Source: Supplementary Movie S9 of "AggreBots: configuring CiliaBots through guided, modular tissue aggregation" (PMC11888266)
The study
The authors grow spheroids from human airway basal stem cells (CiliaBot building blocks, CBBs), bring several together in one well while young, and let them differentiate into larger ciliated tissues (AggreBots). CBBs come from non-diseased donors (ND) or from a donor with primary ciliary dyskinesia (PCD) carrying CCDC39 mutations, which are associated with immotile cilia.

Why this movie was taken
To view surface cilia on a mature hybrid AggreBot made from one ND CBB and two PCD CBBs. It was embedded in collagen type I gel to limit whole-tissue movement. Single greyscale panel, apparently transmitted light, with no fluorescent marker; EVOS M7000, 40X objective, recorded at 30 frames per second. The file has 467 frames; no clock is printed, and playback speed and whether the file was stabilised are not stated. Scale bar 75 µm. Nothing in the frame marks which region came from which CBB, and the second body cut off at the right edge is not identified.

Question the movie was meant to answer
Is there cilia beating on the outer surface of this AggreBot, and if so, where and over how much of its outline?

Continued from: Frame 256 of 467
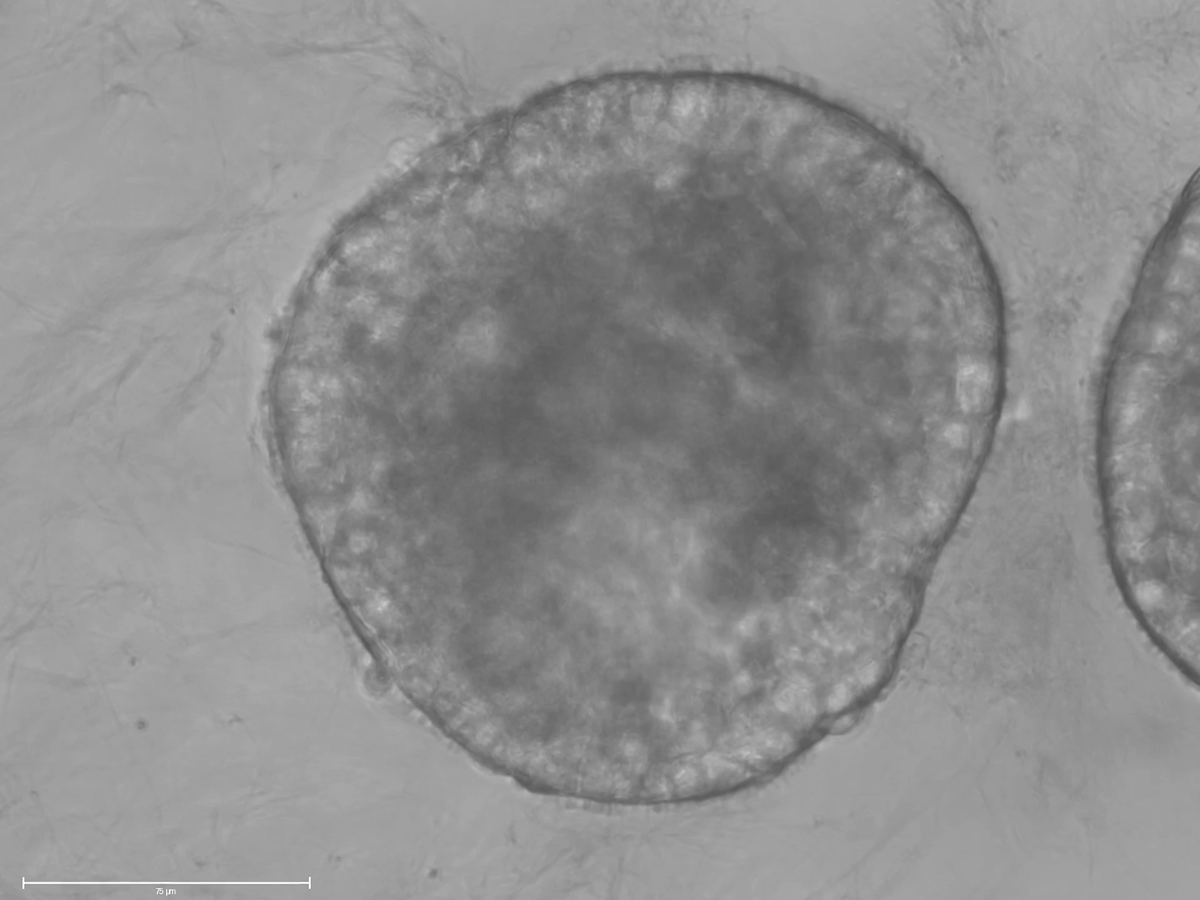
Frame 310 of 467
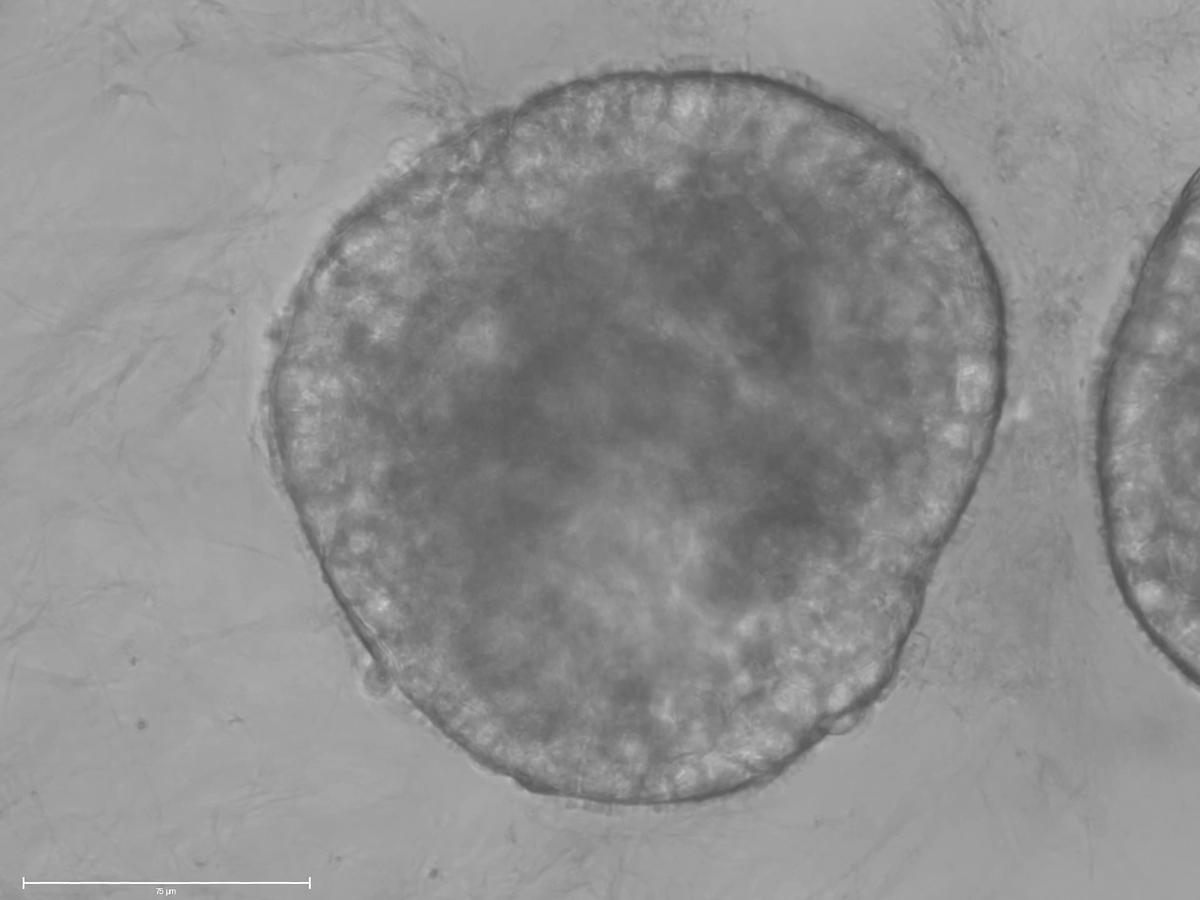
Cilia are still beating from crown to lower facing flank about 10 s into the recording, timed at 30 frames per second, so their dyneins have kept working with no visible fatigue. About seven beats fit into this interval: the crown runs near 4 per second, the shoulder and lower flank nearer 3.5. Those small, local differences suggest that each patch of cells sets its own rate and is only loosely coupled to the next.

On the crown and shoulder, the beat phase still travels along the rim mainly toward the neighbour's side, so this bias is a stable feature of how these cells are oriented or coupled. The neighbour's facing rim beats as well, with a compact tuft near frame 283.

The refractile spot keeps its place beside the facing flank, with no sign of net transport along the surface. The margins away from the neighbour stay quiet, and the edges of the active stretch have not moved.

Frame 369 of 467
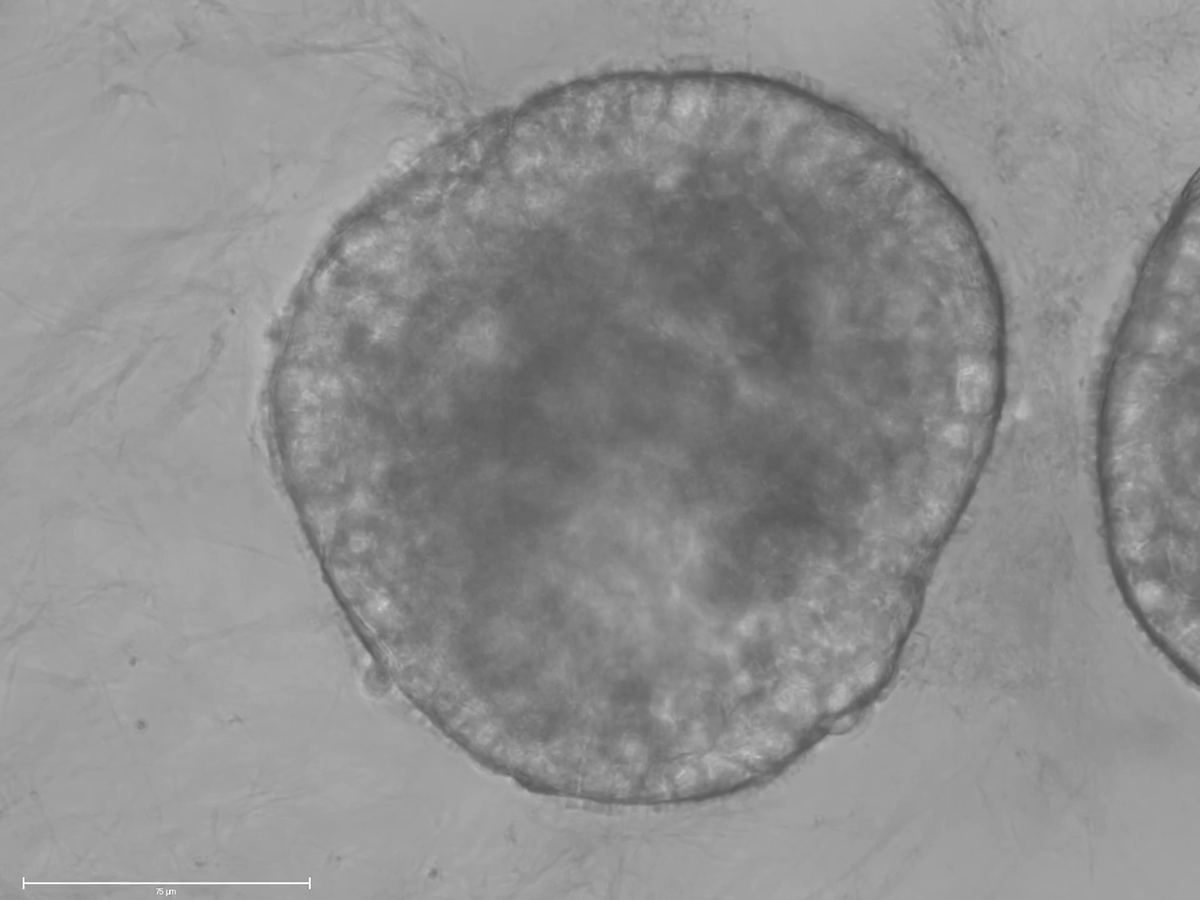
Cilia keep beating to about 12 s, timed at 30 frames per second, at just under 4 beats per second and over the same stretch of surface, while the cells beneath hold still. About seven or eight beats pass in this interval.

The lasting contrast between this stretch and the rest of the outline makes a brief pause in beating a poor explanation for the quiet margin; a stable difference between cell populations is likelier. The lower margin carries stubby projections a few micrometres long that hold the same shape throughout, so that part of the rim is not simply bare. If they are cilia, they are immotile, as expected of PCD-derived cells; they could also be microvilli. Elsewhere along the quiet rim a fringe is sparse or hard to see, so reduced ciliation may contribute. ND and PCD territories carry no marker.

The neighbour's fringe keeps beating, and the refractile spot stays beside the facing flank.

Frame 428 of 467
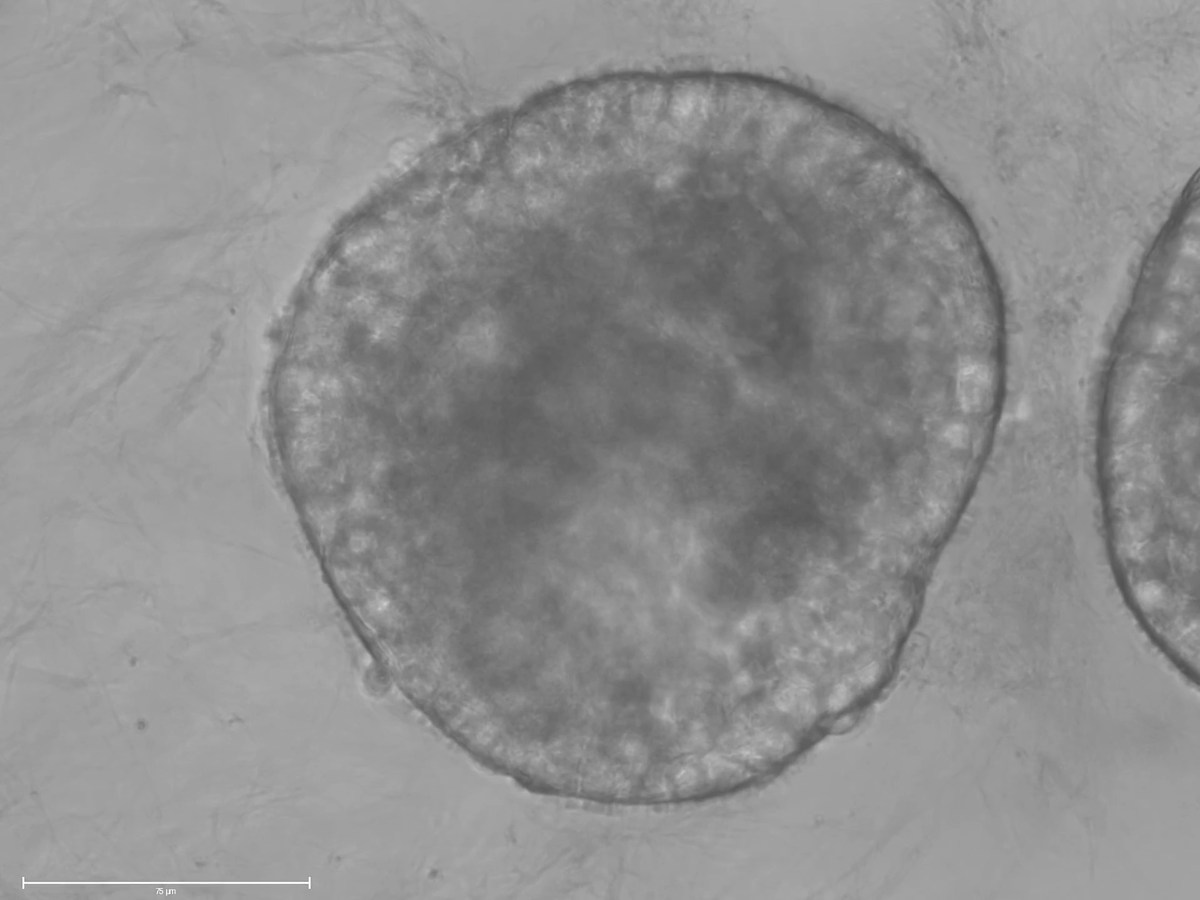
Cilia are still beating at about 14 s, timed at 30 frames per second, at close to 4 beats per second, over cells that hold still. On the crown and shoulder the phase still runs along the rim mainly toward the neighbour's side.

The active stretch is about 180 to 190 µm long, probably some tens of cells across its patches and close to three tenths of this outline. If the three CBBs contributed equally and stayed separate, ND cells should cover about a third, so one continuous ND territory would account for nearly all the visible beating, with PCD cells covering the quiet rest. Equal shares are an assumption, and a single focal plane samples only one section through the surface. Short gaps within the stretch are better explained by non-ciliated cells, which any airway epithelium contains, than by islands of PCD cells, but neither is labelled.

The neighbour's fringe keeps beating. The margins away from the neighbour show no change.

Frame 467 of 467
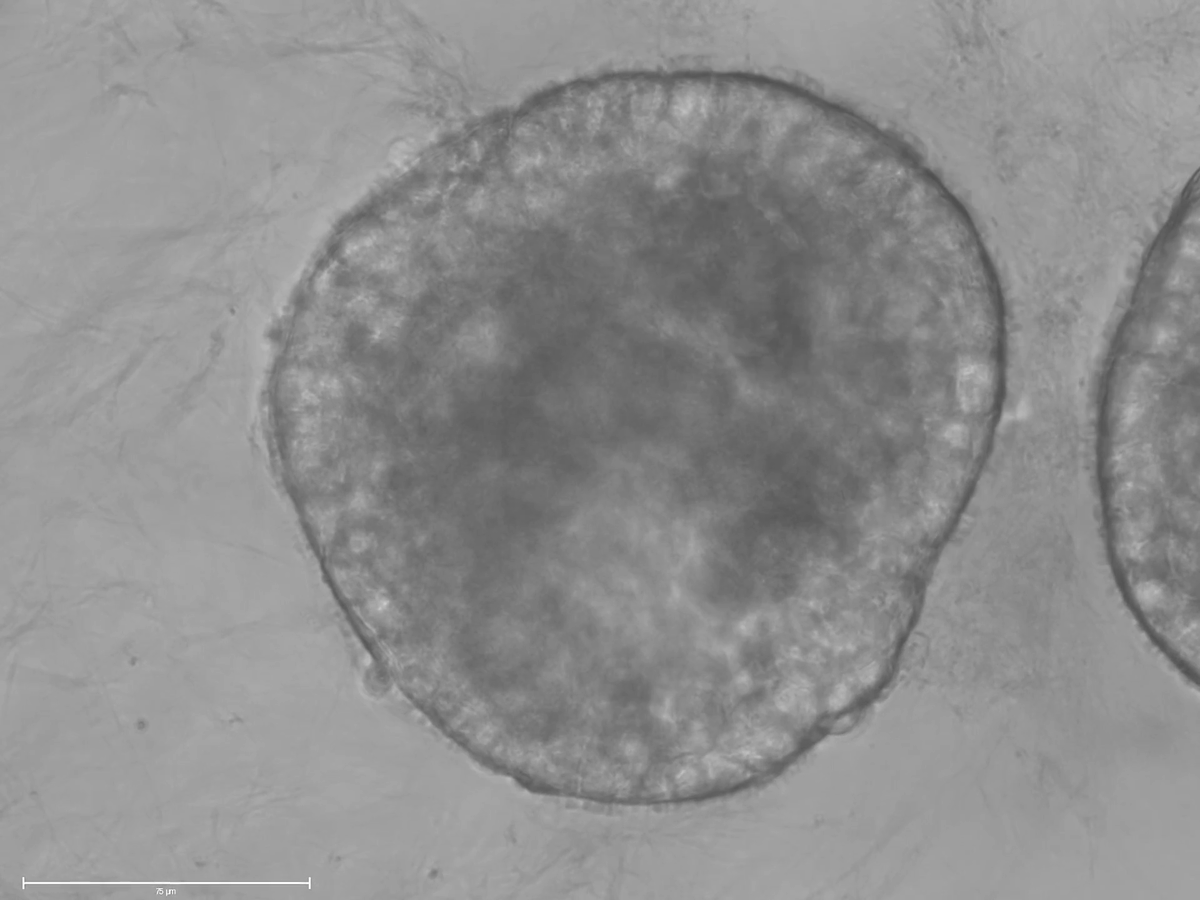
Cilia are still beating at the end, about 15.5 s into the recording at 30 frames per second, at about 4 beats per second. On the shoulder their tufts change between separate projections and a rounded clump over cells that hold still, and the crown and facing flank are as active as they were in the first frames.

So this AggreBot does have cilia beating on its outer surface, most plausibly by dynein-driven bending, along one stretch from the crown over the shoulder to the lower facing flank, about three tenths of the outline. That stretch kept the same edges, apart from short gaps, from start to finish. The remaining seven tenths stayed still, which fits immotile PCD-type cilia on the territory of two of the three CBBs. Very small flicker, gel restraint and sparse ciliation are not excluded there, and a donor marker would be needed to assign the stretch to ND cells.

The neighbour's facing rim also beats to the end, and the refractile spot stays beside the facing flank.

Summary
This AggreBot is an airway epithelium turned apical side out, so its multiciliated cells carry cilia facing the collagen. In motile cilia, dyneins slide microtubule doublets and links convert the sliding into bending; CCDC39 normally helps set the spacing of inner dynein arms and nexin links, so its loss leaves cilia stiff, weakly flickering or still.

Cilia beat from the first frames to the end, about 15.5 s at 30 frames per second, along one stretch running from the crown, over the shoulder beside the neighbouring body and down the flank facing it. Tufts gathered, opened and lay low about 4 times per second (roughly 3.3 to 4.5 between patches) over stationary cells, which fits sustained dynein-driven bending. On crown and shoulder the phase moved along the rim mainly toward the neighbour's side, but neighbouring cilia fell out of step within about 6 µm, so coordination was only local. The rest of the outline showed no rhythmic motion, although its lower margin bears stubby projections. The neighbour's facing rim also beat, at 3 to 4 per second. The AggreBot neither turned nor shifted relative to nearby fibres, as expected if collagen holds it.

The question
Yes, cilia beat on this AggreBot's outer surface, along about 180 to 190 µm, or close to 30% of the outline in focus, with a few short gaps and sharp ends that do not move. Presence, place and extent are well supported, since every interval gives the same stretch. A third would be expected if one ND and two PCD CBBs contributed equally. The same measure in the paper's companion movies gives about 40 to 45% for one ND plus one PCD CBB and about 70% for two ND plus one PCD, so the beating surface follows the ND share. This supports ND cells forming the active stretch and immotile PCD cells the quiet rim, but with one tissue per composition, one focal plane and no donor marker, the assignment remains inferred.

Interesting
1. The beating surface is one nearly continuous territory with sharp ends, as if the ND cells stayed together after fusion and did not mix with PCD cells (moderately sure). The lower end lies close to an indentation that may be a fusion seam; the other does not reach the indentation on the far side (association uncertain). Donor-specific labels with acetylated tubulin staining through the whole depth would test this.

2. The beat is slow, about 4 per second (fairly sure), against about 9 in healthy human nasal spheroids at room temperature (PMC5364668). Gel or mucus load is a possible cause, since added viscosity slows airway cilia (PMC5153504); temperature or cell maturity could also act. It does not look like the stiff, rapid flicker of CCDC39 deficiency (PMC11274998). High-speed imaging before and after gel removal, at a known temperature, would separate these.

3. The stubby projections on the lower margin hold one shape throughout (fairly sure). They could be immotile PCD cilia or microvilli (uncertain), and compression could hide very small flicker. Acetylated tubulin and CCDC39 staining, or electron microscopy, with uncompressed high-speed video, would decide.

